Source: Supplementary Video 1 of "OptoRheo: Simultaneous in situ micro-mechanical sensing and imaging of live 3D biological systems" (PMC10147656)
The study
The authors built a microscope that combines light-sheet fluorescence imaging of live 3D cultures with microrheology, in which the Brownian motion of small beads is tracked to measure the mechanics of the material around cells.

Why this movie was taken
It is a time-lapse of human MDA-MB-231 breast cancer cells expressing tdTomato, shown here in green, inside a peptide hydrogel supplemented with unlabelled collagen I. Polystyrene beads 6 µm across are embedded in the gel. The pink-red spheres are drawn in to mark the beads; their shade stands for the local gel stiffness measured at that time (in the companion movie, darker pink means softer gel and brighter pink stiffer). Imaging was paused at regular intervals for the bead measurements. Single panel, 3D rendering of deconvolved light-sheet volumes in a gridded box, one volume every 10 min for about 7 h; the printed clock runs from 0 to 6 h 50 min. Scale bar 30 µm.

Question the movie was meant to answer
What do the cells' shapes and the stiffness of the nearby gel do over several hours, and is there any relation between them?

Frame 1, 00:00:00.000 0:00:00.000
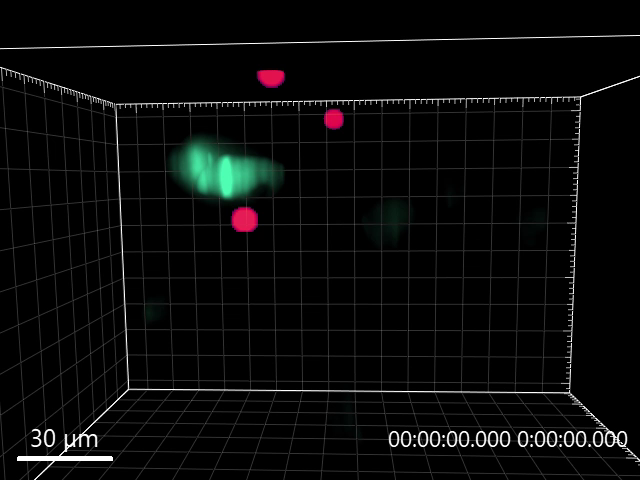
MDA-MB-231 cells are invasive, mesenchymal-like breast cancer cells, here embedded in a soft peptide gel whose added collagen I gives their integrins something to grip. In other 3D matrices, these cells push out actin-driven protrusions, pull on fibres with actomyosin and cut them with matrix metalloproteinases, so they can stiffen the nearby gel by tension or soften it by degradation. Stiffness in turn feeds back on adhesion and contractility. The experiment probes this exchange: tdTomato presumably fills the cytoplasm and so reports cell shape, while each bead's Brownian motion reports local gel mechanics, with a stiffer gel restraining it more.

At the start, one strongly expressing cell body, or possibly two cells pressed together, is already elongated, roughly 30 µm long with a broad end and a tapering one. It shows no thin protrusions, though fine ones could be too dim to see; the internal bands may come from plane sampling rather than organelles. One bead appears within a few micrometres of the cell in projection, and two lie farther off. All three have a similar bright shade, so no clear stiffness difference with distance from the cell is evident yet. Faint signals elsewhere are probably dimmer or out-of-focus cells.

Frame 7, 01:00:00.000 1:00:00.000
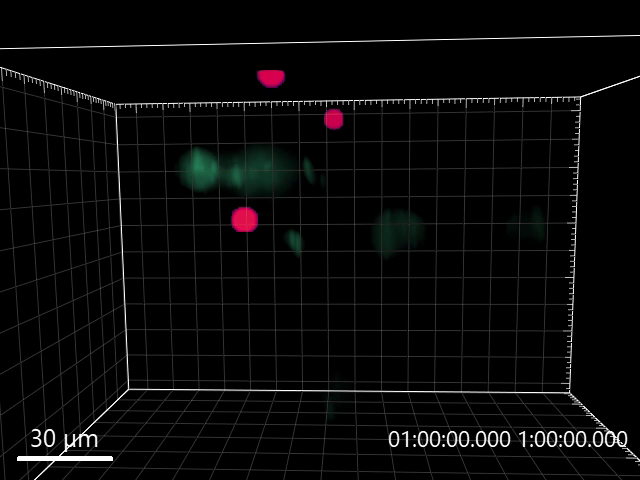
The main cell is probing the gel along its long axis, remodelling its shape within tens of minutes while its body stays largely in place. Its tapering end sends out a thin process that carries a small swelling at the tip by 20 min, probably driven by actin and held by integrin adhesion to collagen. At 30 min most of the tdTomato lies in a rounded rear body; it then spreads forward again, leaving two lobes joined by a waist at 1 h. This could be cytoplasm or the nucleus shifting through an actomyosin constriction, or two touching cells becoming distinguishable. Tip fragments remain ahead, probably linked by a shaft too thin to see.

Another small piece persists beyond the nearest bead from 30 min, perhaps a second protrusion tip. The dimmer neighbours stay rounder; one looks elongated at 40 min only where a fainter cell overlaps it. All cells dim together at 1 h, suggesting an imaging cause rather than tdTomato loss.

The gel reads gradually softer while the cell begins to reach out: all three beads darken, the nearest only slightly and the one ahead of the tapering end most. The darkening is so even from one volume to the next that the shades may be interpolated between sparser measurements, so no single protrusion can be matched to a stiffness change.

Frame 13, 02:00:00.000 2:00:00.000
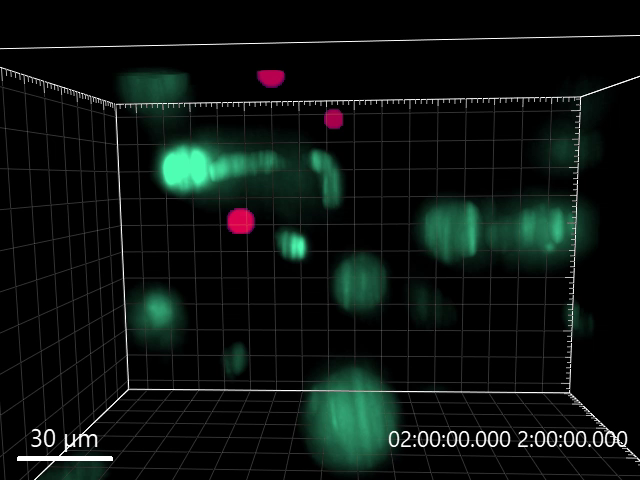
The main cell is polarising into a rounded rear body with a long, thin process in front. The two-lobed form recurs until 1:40, then the forward lobe narrows to a slender shaft by 1:50, and at 2 h a curved tip about 15 µm long lies ahead of it. This favours one cell repeatedly shifting its contents, probably by actomyosin contraction, over two touching cells. The piece beyond the nearest bead persists, still without a visible link.

A rounder neighbour is also migrating, shifting about 9 µm toward the next cell between 1:00 and 1:50 while that cell stays put, so rounded does not mean immobile. At 2 h all cells brighten abruptly, and this neighbour and the cell it approaches step outward together by several micrometres. That step, and the newly visible cells, therefore probably reflect a change in imaging rather than movement or arrivals.

The nearest bead darkens only slightly and moves about 1 µm, perhaps gel displaced by cell force or merely a position update. The two farther beads keep darkening evenly and are darkest so far at 2 h, so the gel around them reads softest just when the process is longest. One of them lies near the process tip in projection, but the other, farther away, darkens too, so degradation by this cell is possible but unproven.

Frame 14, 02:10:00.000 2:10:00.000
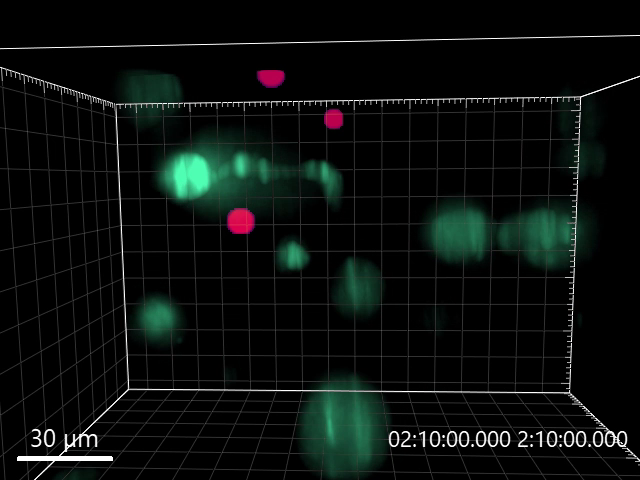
The main cell now shows that its body and leading tip belong to one cell: a faint, thin shaft bridges the gap that separated them at 2 h, supporting the earlier guess of a link too thin to see. The tip holds its position along the axis, about 40 µm ahead of the rear body, consistent with integrin anchorage to collagen. The process behind it changes from a fairly even shaft to a thin strand with two swellings. Cytoplasm has probably partly drained and gathered into packets as cortical tension squeezes the strand, though uneven plane sampling could exaggerate the beading.

Most cells shift about 2 µm in the same direction, so this is probably sample drift rather than migration, and the 3 µm shift of the isolated piece is mostly explained by it.

The bead near the process tip brightens slightly after its long darkening, while the other two keep their shades, so the softening there has stopped or begun to reverse while the tip stays anchored. One small step, possibly interpolated, cannot show that the tip caused it.

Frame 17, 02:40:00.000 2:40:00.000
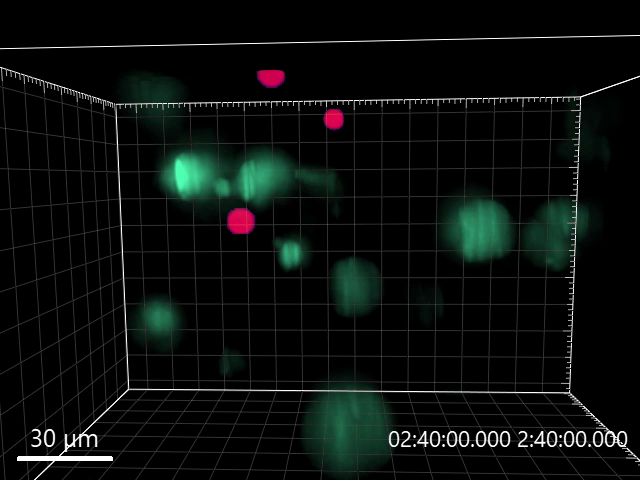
The main cell is shifting contents forward along its process, in a slow build-up followed by a rapid surge. The process is a nearly continuous strand at 2:20, thickens near the body by 2:30, and at 2:40 holds a lobe about 15 µm across. The rear body dims and the tip thins, fitting redistribution within one cell; a second cell entering the strand is less likely but not excluded. Rear actomyosin contraction probably drives cytoplasm, perhaps with the nucleus, through the narrow waist. The rear stays put and the tip keeps roughly its place, so this is not yet whole-cell migration.

The rounder migrating neighbour advances another 6 µm or so in its earlier direction while nearby cells barely shift, so drift cannot explain it.

The bead near the process tip in projection regains a brighter shade, with a weaker change in the other distant bead, suggesting local stiffening. Progressive degradation there is now less likely; tension is possible, but the nearest bead's unchanged shade shows no simple link to the surge.

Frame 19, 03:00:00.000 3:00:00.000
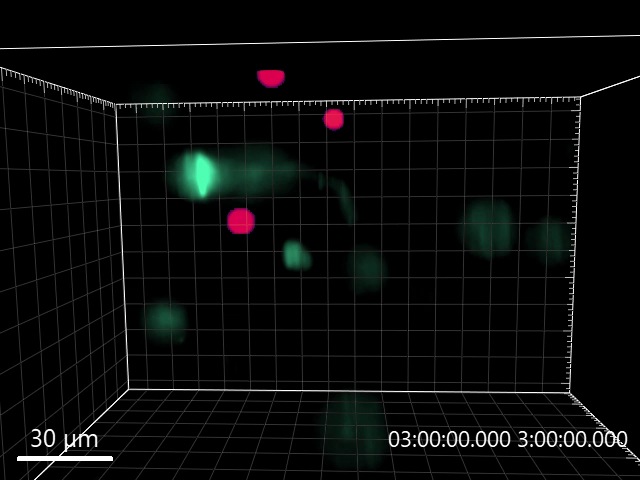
The main cell reverses its forward surge within 10 min, drawing contents back while keeping its front extended. By 2:50 the 15 µm lobe has shrunk to two small swellings as the rear body brightens and the curved tip refills, so tdTomato-filled cytoplasm probably flows out of the lobe both ways. Cortical actomyosin squeezing the process would explain this, and such rapid emptying weakens the idea of a second cell entering. The tip gains a few micrometres, part of it drift, and holds its reach at 3:00, consistent with anchorage to collagen. The later thinning is uncertain because nearly all cells dim together.

The isolated piece elongates and then compacts, so it is probably a living protrusion or cell fragment rather than inert debris. A rounder cell beyond it appears to move about 6 µm, more than the shared 2–3 µm drift, but it is so dim at 3:00 that only part of it may be showing.

Both farther beads brighten modestly by 3:00, while the nearest stays essentially unchanged. Because the bead farther from the process brightens along with the one near its tip, the stiffening looks regional rather than a local pull by this anchored process.

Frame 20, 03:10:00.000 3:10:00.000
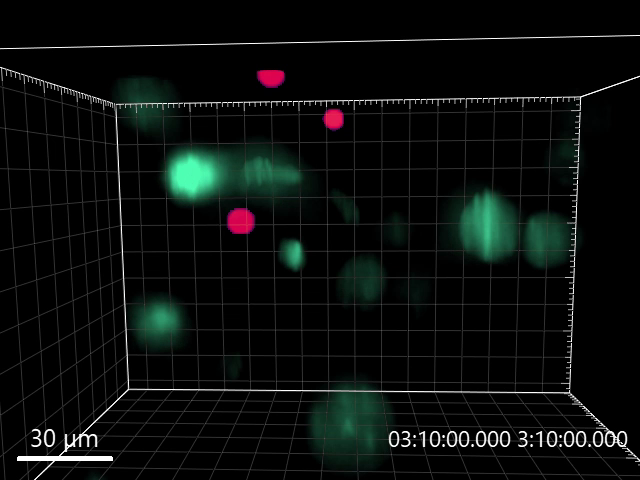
The main cell is probably draining its leading process and gathering cytoplasm closer to the body, while the far end of the process keeps its place. The curved tip becomes shorter and fainter even as nearly every other cell brightens, so this loss is unlikely to be a general imaging effect. Its far end stays within about 2 µm of its earlier position, consistent with continued adhesion to collagen, while the faint link behind it drops out of view. Nearer the body, a distinct strand reappears and the rear becomes rounder and fuller. Cortical actomyosin tension could drive this partial withdrawal, although the general brightening prevents a reliable estimate of how much cytoplasm moved.

The rounder cell beyond the isolated piece shifts back by roughly 4 µm, undoing part of its apparent move at 3:00 as it brightens again, so migration is not established; partial visibility at 3:00 explains much of it. The faint new objects are more likely revealed by the brighter volume than newly arrived.

The beads keep their positions. The farther two continue a slight, even brightening and the nearest is unchanged, so the draining has no distinct stiffness response.

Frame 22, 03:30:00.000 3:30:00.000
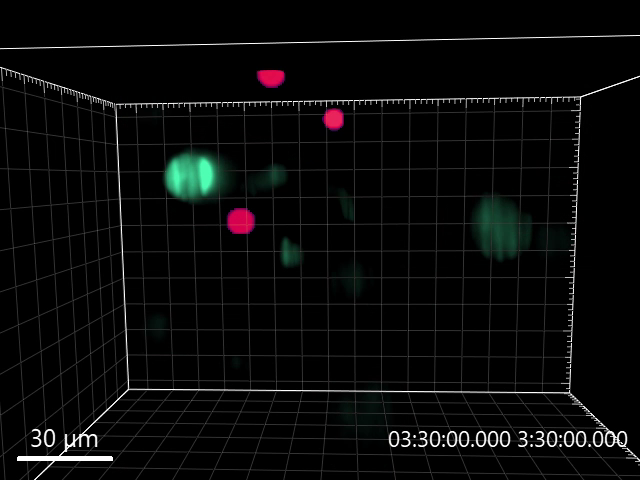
The main cell is still cycling contents through an anchored process rather than withdrawing it. By 3:20 its leading process holds a lobe about 12 µm across, and the curved tip refills as two small swellings, with a faint link reappearing behind them. Actomyosin squeezing of the body and strand probably pushes cytoplasm forward in pulses, while adhesion to collagen keeps the tip within about 3 µm of its earlier position. This recovery corrects the 3:10 reading: the drainage was brief or partly a plane-sampling effect, not the start of retraction.

At 3:30 the lobe looks smaller and the link disappears, but every neighbour dims too, so renewed emptying is uncertain. The rear body stays rounded and in place.

The large neighbour far ahead of the tip shifts about another 4 µm. It appears to be the same rounded cell that was already migrating before 2 h, and it keeps its direction, so this is a slow but persistent migration. The two farther beads brighten slightly and evenly, as before, while the nearest keeps its shade, so this cycle shows no distinct stiffness response.

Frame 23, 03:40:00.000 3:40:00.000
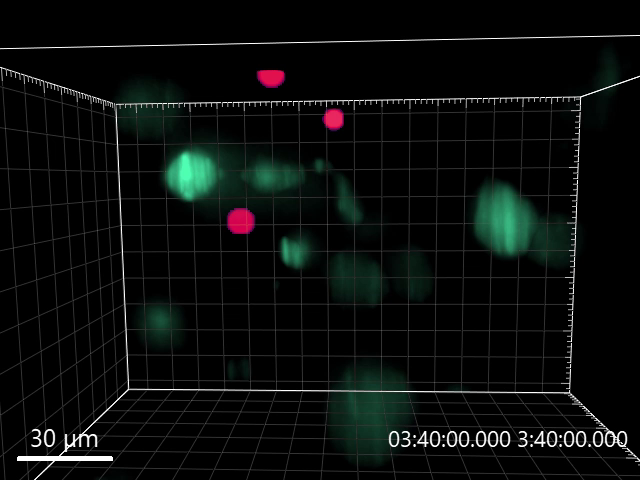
The main cell keeps its leading process extended and filled, so the apparent shrinkage of its lobe at 3:30 was probably mostly the shared dimming, not renewed emptying. The lobe now spans about 20 µm, with its front roughly 6 µm farther along the process; a small swelling reappears between it and the curved tip. The rear body stays rounded and in place but does not brighten as its neighbours do, so some cytoplasm may have moved forward, probably under actomyosin pressure. Display saturation and the general brightening prevent a firm estimate. The tip's far end lies about 3 µm farther out, too little to separate extension from better visibility, and its persistence still fits adhesion to collagen.

The large pale cells around it brighten together, so they were probably already present rather than newly arrived. The beads keep their positions and essentially their shades, giving no measured stiffness response to the fuller process.

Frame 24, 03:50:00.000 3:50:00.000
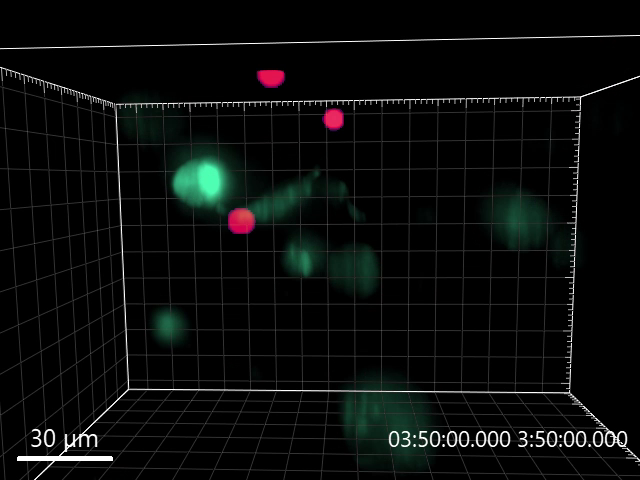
The main cell swings the near part of its leading process sideways, toward the nearest bead, while drawing cytoplasm back into its body. The 20 µm lobe becomes a slanted, slimmer strand whose base lies roughly 12 µm from its earlier line, and a short stub on the body now points toward it past the bead. The bend near the tip and the far end stay within about 3 µm, so the process probably pivots about an anchored front. Uneven actomyosin tension or slackening and buckling could cause this; a new branch replacing the old strand is also possible. The rear body brightens, especially at its front, as most neighbours dim, supporting backflow, though saturation prevents measuring it. Its 3–4 µm shift is mostly shared drift.

The pale cell beyond the isolated piece shifts about 2 µm against that drift, so it may be migrating.

The nearest bead's lighter patch is probably tdTomato signal overlapping it in projection, not stiffening or proof of contact. All beads otherwise keep their shades, so no mechanical response is measured.

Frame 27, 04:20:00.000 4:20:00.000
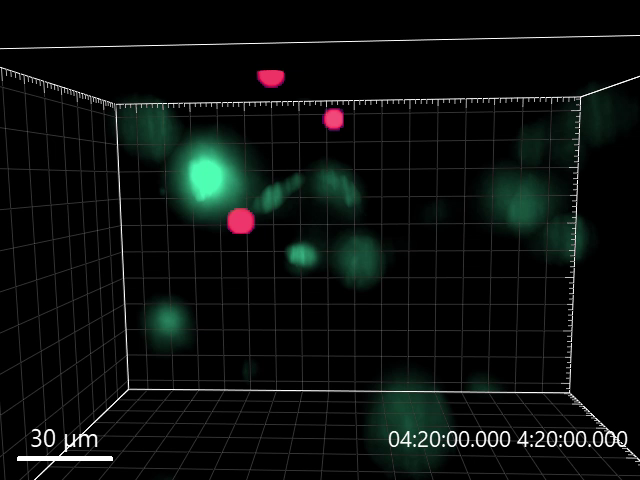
The main cell keeps its process on the slanted path it took at 3:50 while its contents shift along it, so the sideways swing was lasting. At 4:00 a faint arch joins the strand to the tip, supporting one continuous cell. By 4:10 the strand almost vanishes while a bright spur from the body reaches the nearest bead in projection; at 4:20 two swellings refill the strand and the tip looks broader. Actomyosin squeezing probably drives this, although plane sampling may exaggerate the 4:10 gap. The tip's far end draws back several micrometres, partly through drift, so anchorage may be loosening. The body becomes compact, but blur hides its outline and the spur's fate.

The large foreground cell shifts about 7 µm across three intervals, unlike its neighbours, so it is probably migrating. A pale neighbour behind the main cell also moves a few micrometres closer to its rear.

The nearest bead, slowly darkening until 4:00, brightens abruptly at 4:10, just as the spur reaches it, and again at 4:20. Cell tension on the gel there is therefore possible. But the bead near the tip steps up at 4:10 too and the remaining one at 4:20, so gel-wide stiffening or a measurement effect fits at least as well.

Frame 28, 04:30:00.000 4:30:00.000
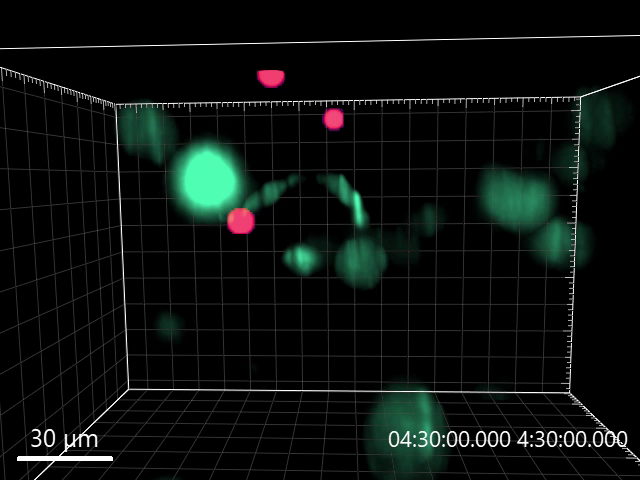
The main cell still holds a long, arched process under probable anchorage at its front. At 4:30 three swellings run from beside the nearest bead up to the arch, and beyond a short dark gap the tip descends as a slim, segmented strand, brightest at its far end. That end lies about 5 µm farther out than at 4:20, roughly recovering the apparent withdrawal. This corrects the 4:20 reading: the broad tip, compact body and possible loosening of adhesion were probably mostly blur, since most cells look sharper now. Some cytoplasm may have been pushed into the tip by actomyosin pressure, but the sharper volume prevents a firm claim. The body is full and rounded, without the earlier spur.

The tip now ends a few micrometres from a pale neighbour in projection, which does not show contact. The pale cell below the main cell dims as others sharpen, perhaps because it lies at a different depth.

The nearest bead and the farthest one brighten a little more, while the bead near the tip holds its shade. Stiffening thus continues around a fully outstretched cell, and least where the process ends, which does not favour pulling by its front.

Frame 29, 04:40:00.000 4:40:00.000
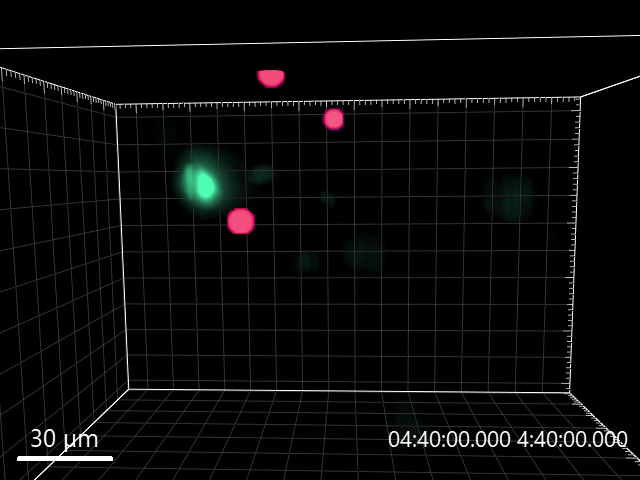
The main cell has probably pulled back or emptied the far end of its process, but a severe dimming of every cell limits how much of this can be read. The tip strand, which outshone the pale neighbours at 4:30, is gone from its place while the neighbour beside it stays faintly visible, so dimming alone does not easily explain its loss. Only two faint pieces remain: one near the body, and one roughly 10 µm back from the old tip, inside the arch. Neighbours shift just 1–3 µm, so release of front adhesions followed by actomyosin recoil is possible; draining or missed planes could look similar. Front anchorage is now less certain.

The body stays in place. Its apparent shrinkage and split core probably reflect reduced saturation and plane sampling, not rounding or division.

All three beads look slightly brighter, suggesting modest further stiffening. Because the change is shared, it points to a gel-wide or measurement effect rather than this cell's pulling.

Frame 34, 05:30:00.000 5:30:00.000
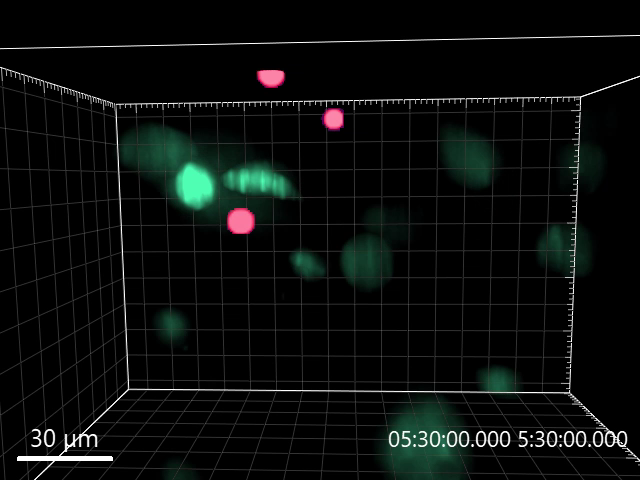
The main cell is now withdrawing its leading process, confirming the front release suspected at 4:40. When the process is visible again at 4:50, its tip lies where the faint outer fragment was; it then shortens by about 8 µm by 5:30 while the body shifts only about 2 µm backward. Loss of front adhesions followed by actomyosin contraction would explain this slow recoil without forward migration. By 5:30 the process is a thick lobe about 24 µm long. The body looks smaller even as neighbours brighten, so some cytoplasm has probably moved forward into it.

The large neighbour far ahead, which had migrated steadily away from the main cell until about 4:00, turns and covers roughly 15 µm in a new direction. A thin projection appears at 5:00 on the side it moves toward, and the cell is elongated by 5:30, fitting protrusion-led movement. The pale neighbour behind the main cell has also moved about 7 µm since 4:30 and now overlaps the body's rear in projection, which need not mean contact.

The two farther beads brighten steadily, suggesting stiffening, while the nearest fluctuates, peaks at 5:20 and then darkens slightly. Stiffening during withdrawal argues against it depending on this cell's outstretched front, but its cause remains unresolved.

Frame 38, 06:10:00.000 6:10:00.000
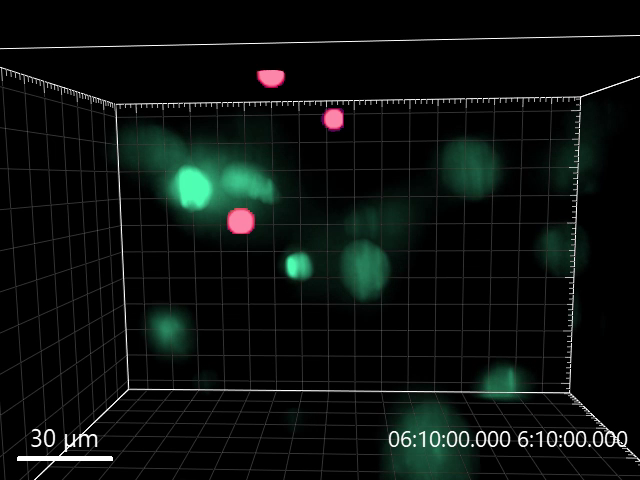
The main cell keeps withdrawing its process, but more slowly. The tip recoils about 6 µm by 6:00 and then stalls, leaving a lobe roughly 18 µm long. The body stays nearly in place, so the cell is probably compacting under actomyosin tension without migrating. Its brief fading at 6:00 is probably blur, as the lobe and body recover at 6:10.

The isolated piece contracts from an oblique shape about 11 µm long into a compact, roughly 8 µm sphere. It brightens even when the main cell fades, so rounding may have gathered its tdTomato into a thicker volume, although a change in depth could contribute. With still no visible link, a separate small cell or fragment now seems likelier than a protrusion tip.

The migrating far neighbour rounds up by 5:50 and then moves little beyond shared drift, so its elongated migratory phase has paused, perhaps through loss of adhesion or polarity.

All three beads reach the same brightest shade by 5:50 and stay exactly there. The gel reads stiffest while the main cell and far neighbour are rounder, which does not establish cause. The identical shades probably mark the top of the display range, so any further stiffening, or differences between beads, would be hidden.

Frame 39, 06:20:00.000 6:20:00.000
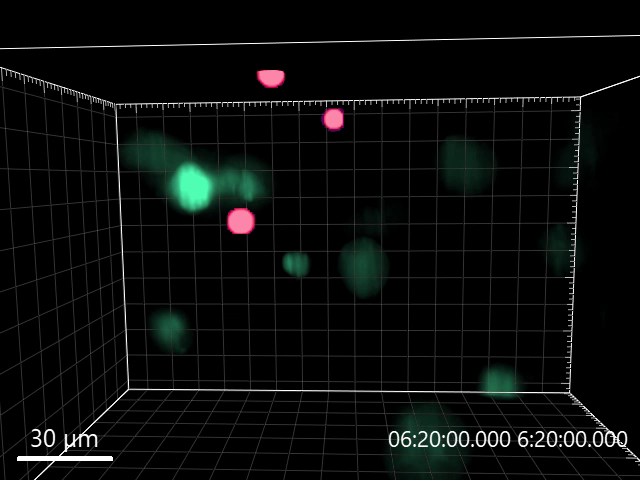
The main cell is probably drawing some cytoplasm from its stalled process back into the body, while the process itself barely shortens. The lobe becomes fainter and breaks into two weak patches, and a dim bridge now fills the dark gap between it and the body, as expected of one continuous cell. The body stays bright and rounded while nearly all neighbours dim, which fits actomyosin-driven backflow, but the shared dimming and the body's saturation leave the amount unknown. The tip lies about 2–3 µm further back, half of which could be drift, so the slow recoil has at most resumed slightly.

The isolated piece stays compact at about 8 µm but loses most of its brightness, so its earlier brightening was probably largely depth or plane sampling rather than tdTomato concentrated by rounding. The far neighbour remains rounded and shifts little beyond drift, so its migration is still paused.

The beads hold their positions and remain at the brightest shade, probably the top of the display range, so the gel still reads stiff but a further rise could not be seen.

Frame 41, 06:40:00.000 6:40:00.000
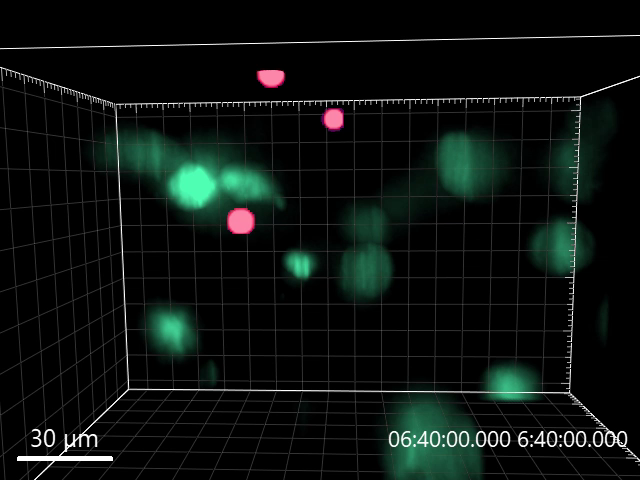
The main cell has paused its withdrawal and is probably protruding again. By 6:30 its fragmented lobe refills into one compact mass, and a thin, hooked tip appears ahead of it; by 6:40 the lobe and hook together reach about 20 µm. The end lies about 5 µm farther out than at 6:20, with perhaps 1–2 µm due to shared drift. Actin assembly could drive the hook while actomyosin pressure refills the lobe, but most cells brighten strongly by 6:40, so a tip too dim to see earlier is also possible. The body stays full and in place, separated from the lobe by a narrow waist. This weakens the 6:20 reading of renewed recoil and backflow, which was brief or largely dimming.

A faint band between two pale neighbours ahead, which also showed when the volume was bright at 6:10, reappears, so it is probably a dim process or out-of-focus cell that was there all along; it does not establish contact. The isolated piece stays compact, and the far neighbour remains rounded without clear migration.

The beads remain at the brightest shade of the display, so whether stiffness changed during this recovery cannot be read.

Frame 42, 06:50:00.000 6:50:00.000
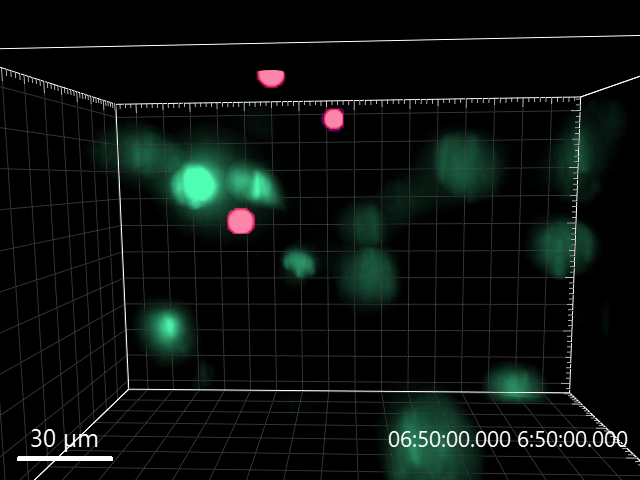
The main cell holds its renewed front and is probably filling it, so the process stays extended as the recording ends. The thin hook of 6:40 becomes a broad, tapering wedge whose end stays within about 1 µm of its earlier place. The lobe's brightest part shifts from beside the body to just behind the wedge, while most neighbours dim. Cytoplasm pushed forward by actomyosin pressure into an actin-supported front would explain this, though plane sampling could sharpen the bright band. The persistence makes real re-protrusion at 6:40 somewhat likelier. The body remains rounded and nearly in place.

The band between the pale neighbours fades as they dim, so its identity stays open. The isolated piece dims but remains compact.

The beads remain at the brightest shade of the display, unchanged since 5:50, so the last hour cannot show whether re-extension met a stiffness change. Over the movie, the nearest bead read slowly softer until 4:00, while the process lengthened, then abruptly stiffer from 4:10, before the front was lost. But the farther beads had begun to brighten by 2:20, during extension, so the order suggests a broad gel change or a measurement effect as much as an exchange with this cell.

